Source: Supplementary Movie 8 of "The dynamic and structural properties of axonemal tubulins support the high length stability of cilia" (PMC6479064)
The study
The authors extract tubulin from the axonemes (the microtubule core of cilia) of the green alga Chlamydomonas reinhardtii, purify it, and test in vitro how microtubules made from it grow and shrink, with bovine brain tubulin for comparison.

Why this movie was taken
It is one of the fast recordings of a single axonemal microtubule, made to follow changes at its ends. There are no cells. Axonemal tubulin with GTP at 28 °C extends from a stabilised bovine brain microtubule seed fixed to the coverslip. Imaging is interference reflection microscopy, which is label-free: the microtubule appears dark on a grey background, and the authors take weaker contrast to mean fewer protofilaments (the strands forming the tube wall). Seed and extension are not marked separately. One panel, 343 frames; the printed clock runs from 00:00 to 09:41, but its units are not stated. The methods give 10 frames per second for fast imaging, which does not clearly match the clock. The scale bar length is not given. Tubulin fraction and concentration are not stated for this movie.

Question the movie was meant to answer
How do the length, shape and contrast of the microtubule change over time, and is the change the same along its whole length?

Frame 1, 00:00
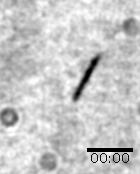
The system is a single microtubule, a hollow tube of αβ-tubulin dimers stacked head to tail into protofilaments that bond side by side. A stabilised bovine brain seed, fixed to the glass, serves as a template, and Chlamydomonas axonemal tubulin can add to its ends. Dimers join carrying GTP, which is hydrolysed once they are in the lattice. In other microtubule work, a GTP-rich end region stabilises growth, and its loss leads to catastrophe, when protofilaments curl outward and the tube shortens rapidly. The plus end normally grows faster than the minus end. With no cilium, motors or associated proteins present, any behaviour here should come largely from tubulin itself. The experiment asks how the ends change, and whether all protofilaments extend and retract together.

At the start the polymer is short and straight, slightly longer than the scale bar. Its strong contrast along most of its length suggests a largely complete wall, with no obvious thin segment. One end fades into a narrow, weak tip, which could be a few protofilaments running ahead of the rest, though optical blur or tip motion could look similar. The other end is blunter. This frame alone cannot show polarity, the seed boundary, or whether either end is growing or shrinking.

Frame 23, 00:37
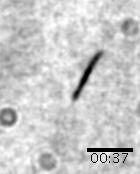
The microtubule is growing slowly at one end, with axonemal tubulin adding there faster than it leaves. The end that began with the weak tip advances by roughly 8% of the polymer's length relative to the glass, mostly in the first half of the interval, while the blunter end stays nearly fixed. This asymmetry fits plus-end growth at the faint tip, but does not prove polarity. No full catastrophe is visible.

The growing end also bends gently to one side, and the bend persists from about 00:11 onward. The segment behind this tip stays almost as strongly contrasted as the middle until about 00:35. It then weakens within two or three frames, so the strong region now ends roughly a tenth of the polymer's length further back, although the tip does not retreat. Some protofilaments may have been lost from that segment while others held the length, which would leave a partly open and more flexible wall. A complete but unanchored end lifting slightly from the glass could look the same, so contrast alone does not settle it.

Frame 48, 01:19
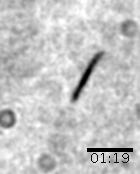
The microtubule stays in a near-steady state, with tubulin gain and loss almost balanced at both ends. The bent end extends by at most a few percent of the polymer's length, mostly early in the interval, and then holds. The blunter end shifts only as much as the surrounding particles do, so that is drift of the field, not growth. There is no catastrophe, so the growing end has probably kept enough GTP-tubulin to remain stable.

The bend keeps the same direction and nearly the same curve. A short free end swinging with thermal motion should vary more, so this favours a curvature built into the lattice or a tip held near the glass. The outer segment also remains weaker in contrast than the middle. If protofilaments are missing there, the lagging ones have not visibly caught up and closed the wall, but a slight lift from the glass remains possible.

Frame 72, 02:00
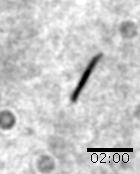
The bent end shortens briefly and then stabilises, so tubulin loss outpaced addition for a moment without a full catastrophe. Between about 01:42 and 01:50 the tip retreats by roughly 6% of the polymer's length, several times its usual frame-to-frame variation, and then recovers about a third of that by 02:00. The blunter end holds its place.

The loss stops well short of the strong middle segment. Probably only the leading, weakly supported protofilaments at the tip came off, and stabilising GTP-tubulin or the better-formed wall behind them halted it. A tip that lifted from the glass would also seem to shorten, although the reduced length persists to the end of the interval.

Stability of the rest does not demonstrate a GTP-rich cap over the whole polymer, because the stabilised brain seed, whose boundary is unseen, would persist without one. Only the axonemal extension needs such protection. The bend keeps its direction, and the outer segment remains weaker than the middle, with no sign of wall closure. A persistently incomplete wall still fits.

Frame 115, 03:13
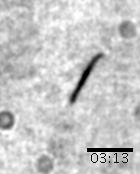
The microtubule has resumed slow net growth, gaining roughly 5% in length once field drift is allowed for. About half comes at the bent end, which advances mainly between 02:20 and 02:33 and recovers the ground lost earlier, so tubulin addition there again outpaces loss. The blunter end then advances by 2–3%, from about 02:50, as a narrow, weak taper: the first growth resolved at that end. No catastrophe occurs.

The bent outer segment also weakens gradually, by about a tenth of its contrast, without losing length. By 03:01 a strong middle is flanked by weaker portions on both sides. The flank toward the blunter end has been slightly weaker since the start, partly because the background there is brighter, so only its fresh tip is new. The middle may contain the complete-walled brain seed, with axonemal extensions of fewer protofilaments beyond it, but the seed is unmarked. Thinning without shortening on the bent side favours slow loss of some protofilaments there, although slight lifting from the glass could also weaken it.

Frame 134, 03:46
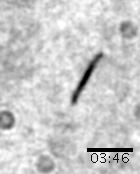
The microtubule pauses again: no net growth or catastrophe is resolved, so tubulin gain and loss at both ends are probably close to balance. Its length stays within a few percent after drift, and the slow growth of the last interval has not continued.

What changes is shape. The sharp hook at the bent end relaxes into a gentler curve from about 03:35, and in the last frame the formerly blunt end turns slightly toward the same side. The outer segments therefore seem free to flex while the middle stays straight, as expected if the middle contains the surface-fixed seed. This weakens the earlier idea of a rigid built-in curve or a tip firmly held near the glass, though the blunt-end turn needs to persist to count.

Both flanks remain narrower and weaker than the middle, without clear progressive thinning. Extensions with fewer protofilaments, which would bend more easily, still fit; so do ends lifting slightly from the glass.

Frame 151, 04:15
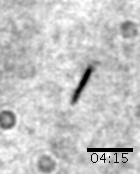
The extension at the bent end undergoes the first clear catastrophe of the movie. The polymer still holds its length at 03:56, but by 04:01 the strongly contrasted rod has lost roughly a quarter of that length. The axonemal extension there has probably lost its stabilising GTP-tubulin, so lateral bonds failed and protofilaments peeled apart faster than tubulin could add. Breakage of the outer segment could also be this abrupt.

Shortening stops near the strong middle segment and the rod then stays stable, as expected if depolymerisation has reached the stabilised brain seed. The opposite end does not shorten, so the ends behave independently.

A very faint, sharply curved wisp remains beyond the rod, barely visible at 04:01 and clear from 04:04 through 04:15. It may be a few surviving protofilaments, which would mean the wall was not lost uniformly, or an early thin regrowth; a lifted remnant could look similar. The abrupt loss makes simple lifting of the whole end less likely.

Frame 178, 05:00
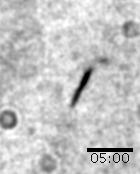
Both ends now gain tubulin, in different ways. The bent end is probably regrowing after its catastrophe as a thin, curved extension instead of a full tube: the faint wisp changes little until about 04:30, then reaches farther from 04:35 onward, roughly doubling its reach by 05:00. This weakens the idea of a static remnant, although surviving protofilaments could have served as the template. Its very weak contrast and persistent curve suggest a few protofilaments growing without a closed wall.

The opposite end starts to lengthen at about 04:47 and by 05:00 has gained nearly a tenth of the rod's length as a narrow, weak extension beyond its old tip. The glass mottle and attached particles drift together, so this is growth against the surface.

The wisp runs continuously from the rod until 04:57. At 04:59 its base fades, leaving a gap, and the rod's end next to it draws back by about a tenth of the rod's length. The outer part stays in place and looks stronger. The base and the rod's end may have lifted from the glass, or protofilaments there may have been lost, perhaps freeing the outer piece. The two end changes nearly cancel, so rod length alone hides them.

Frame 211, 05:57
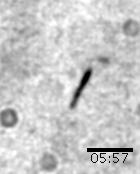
The microtubule keeps growing at the end opposite the wisp, where axonemal tubulin adds a further 7% or so of the rod's length by 05:57. The new portion is narrower and weaker than the older lattice, and it begins where the tip stood before growth started. The rod therefore has not simply slid, because a sliding rod would carry its old, stronger tip with it. A thin extension with fewer protofilaments fits, though a slightly raised one would also be weak.

The thin extension at the bent end has stopped its clear advance, so tubulin addition and loss at its tip are probably close to balance. The outer piece changes shape slightly, but its reach is no greater at 05:57 than at 05:00, and it has neither thickened into a full wall nor collapsed. A very faint link to the rod shows at times between 05:09 and 05:38. That favours an attached sheet of few protofilaments arching away from the glass over a detached fragment, although a fragment stuck to the glass could also stay put.

The rod's end facing the wisp draws back by a further few percent, through slow protofilament loss or slight lifting.

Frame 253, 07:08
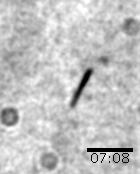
The opposite end finishes a growth phase and then pauses. It gains about another 5% of the rod's length by 06:20–06:50 and then holds, so tubulin gain and loss there come into balance. Since the catastrophe this thin extension has added roughly a fifth of the rod's length. There is no second catastrophe.

The rod's end facing the outer piece draws back slowly, by about 4–5%, so overall length changes little although both ends have moved. If the stabilised seed does not shorten, either some axonemal lattice still lay beyond it at that end, or the end is gradually lifting from the glass.

The thin extension at the bent end neither advances nor thickens. Its outer piece changes between hooked and straighter shapes, lying flatter at 06:32 and more compact at 07:08, as expected if a flexible sheet of few protofilaments moves partly in and out of the near-glass region. It still stays near the rod, but a fragment tethered to the glass could do the same. The rod keeps the same order of contrast along its length, strongest next to the outer piece and weakest in the new extension, so no lasting filling-in of protofilaments is seen.

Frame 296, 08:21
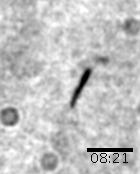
The microtubule stays close to steady state: rod length is unchanged within a few percent, and there is no second catastrophe. The opposite end holds its place, so tubulin gain and loss are nearly balanced on its thin axonemal extension. The end facing the outer piece draws back by perhaps another 2% and its contrast fades slightly, which slow protofilament loss or a slight lift from the glass could explain.

The thin extension again changes shape more than reach. Its compact outer piece flattens and lengthens from about 07:32, and stays so at 08:21, but mostly back toward the rod, with its far end almost fixed. More of an existing flexible sheet has probably settled near the glass; new growth would be expected to push the tip outward. A very faint haze toward the rod, clearest around 07:45, modestly favours continued attachment.

The newly grown portion at the opposite end remains clearly weaker than the lattice it grew from, with no gain in contrast. Lagging protofilaments have not visibly caught up there, so a lasting thin extension fits, although its height above the glass is unknown.

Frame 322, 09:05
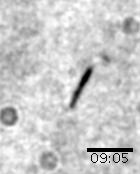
The rod's end facing the outer piece advances again while the outer piece itself moves, and the near-simultaneous changes suggest that the two are mechanically linked. Between about 08:33 and 08:42 that end regains roughly 5% of the rod's length as a narrow taper. Over the same period the outer piece becomes compact, turns to point more steeply away and shifts outward from the rod, its far end included. Disassembly from the tip would pull that end back. A flexible sheet and the rod's end settling or straightening together fits well; axonemal tubulin adding protofilaments at the rod's end is also possible.

From 08:45–08:50 a patch brighter than background appears between rod and outer piece and persists. In interference reflection, a filament raised about a hundred nanometres can turn from dark to bright, so this modestly supports an attached arch over a detached fragment. A bright particle settling there could look the same.

The opposite end holds its length, so its thin extension is neither growing nor shrinking, and there is no second catastrophe.

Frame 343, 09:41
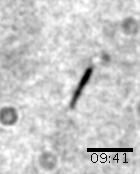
The microtubule ends the movie near steady state: the rod's length is unchanged within a few percent, and there is no second catastrophe. The slight gain at the end facing the outer piece has all but stopped, so sustained regrowth of a full wall is unlikely. The opposite end's thin extension stays in place and weak, still consistent with fewer protofilaments.

The outer piece swings between flatter (09:10, 09:29) and more compact, hooked shapes (09:17, 09:41) without clearly advancing, which suggests flexing instead of tubulin gain or loss. The bright patch beside it persists while the surrounding mottle changes, so background alone no longer explains it well. A raised, arched sheet of few protofilaments fits, but overlapping bright fringes, a bright particle or a separate stuck fragment could look similar.

Overall, change was uneven: one end grew slowly, shortened abruptly to a more strongly contrasted segment and then carried only a faint, curved extension, while the other never collapsed and, after the catastrophe, grew a thin extension about a fifth of the rod's length.

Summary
A microtubule grows when GTP-tubulin joins its protofilament ends. When stabilising GTP-tubulin is lost, protofilaments separate and the wall collapses. Here axonemal tubulin extended one end slowly and unevenly (00:00–03:13) into a gently bent extension. Its outer segment weakened at about 00:35 without losing length, and its tip briefly lost about 6% of the polymer's length (01:42–01:50) before recovering. That extension collapsed abruptly between 03:58 and 04:01, removing a little over a quarter of the polymer. Shortening stopped at a strongly contrasted segment that probably includes the stabilised brain seed.

A faint, curved remnant or thin regrowth remained, reached farther by 05:00, and then mainly changed shape without rebuilding a visible full wall. Meanwhile the opposite end, which never collapsed, grew a narrow, weak extension about a fifth of the rod's length (04:47 to about 06:30), then paused. The rod's end facing the curved piece drew back, abruptly at 04:59 and slowly until about 08:21, then partly recovered by 08:42.

These opposed changes nearly cancelled, so rod length looked steady and ended only about 10% longer than just after the catastrophe. The glass mottle and attached particles drift together, which makes the end movements measurable against the surface. Polarity remains unknown.

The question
The movie answers this partly. Change in length and shape is clearly uneven: the straight polymer at 00:00 is longer and bent at 02:00, while by 04:01–04:15 one end has lost its strong extension and the other remains. From 04:47 that other end lengthens. The faint outer piece at 05:00, 07:08 and 09:41 changes position or shape without thickening.

Contrast also differs along the length. The clearest cases are the bent segment after 00:35 and the opposite end's new extension after 05:00, which starts at the old tip and stays weaker than the lattice behind it. This supports fewer protofilaments in those regions, but height and focus could contribute. The movie cannot count protofilaments, locate the seed boundary, or give rates without the clock units and scale.

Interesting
1. The extension bends toward the same side before the catastrophe (02:00) and after it (04:15). Surviving protofilaments, or a defect in the seed end, may have templated the same incomplete wall twice. Confidence is low to moderate. Repeated growth cycles on one seed, followed by cryo-electron tomography, would test this.

2. At about 08:33–08:42 the outer piece shifts and the rod's facing end advances, and a persistent bright patch appears between them from 08:45–08:50. An attached, arched sheet of few protofilaments would link these changes. Confidence is moderate for the joint movement, but low for arching: bright patches also appear in Supplementary Movie 6, some away from its central microtubule. Sparsely labelled tubulin with height-sensitive imaging, or gentle flow, could distinguish an arch from a stuck fragment.

3. After the catastrophe one end of the rod gains while the other draws back. Sliding is unlikely, because the ends move at different times and the new portion is weaker than the tip it grew from. Growth at one end is well supported; whether the other loses tubulin or lifts from the glass is open, and its partial recovery at 08:42 favours lifting. Confidence is high for the growth and low for loss. A labelled seed and polarity marking would decide.

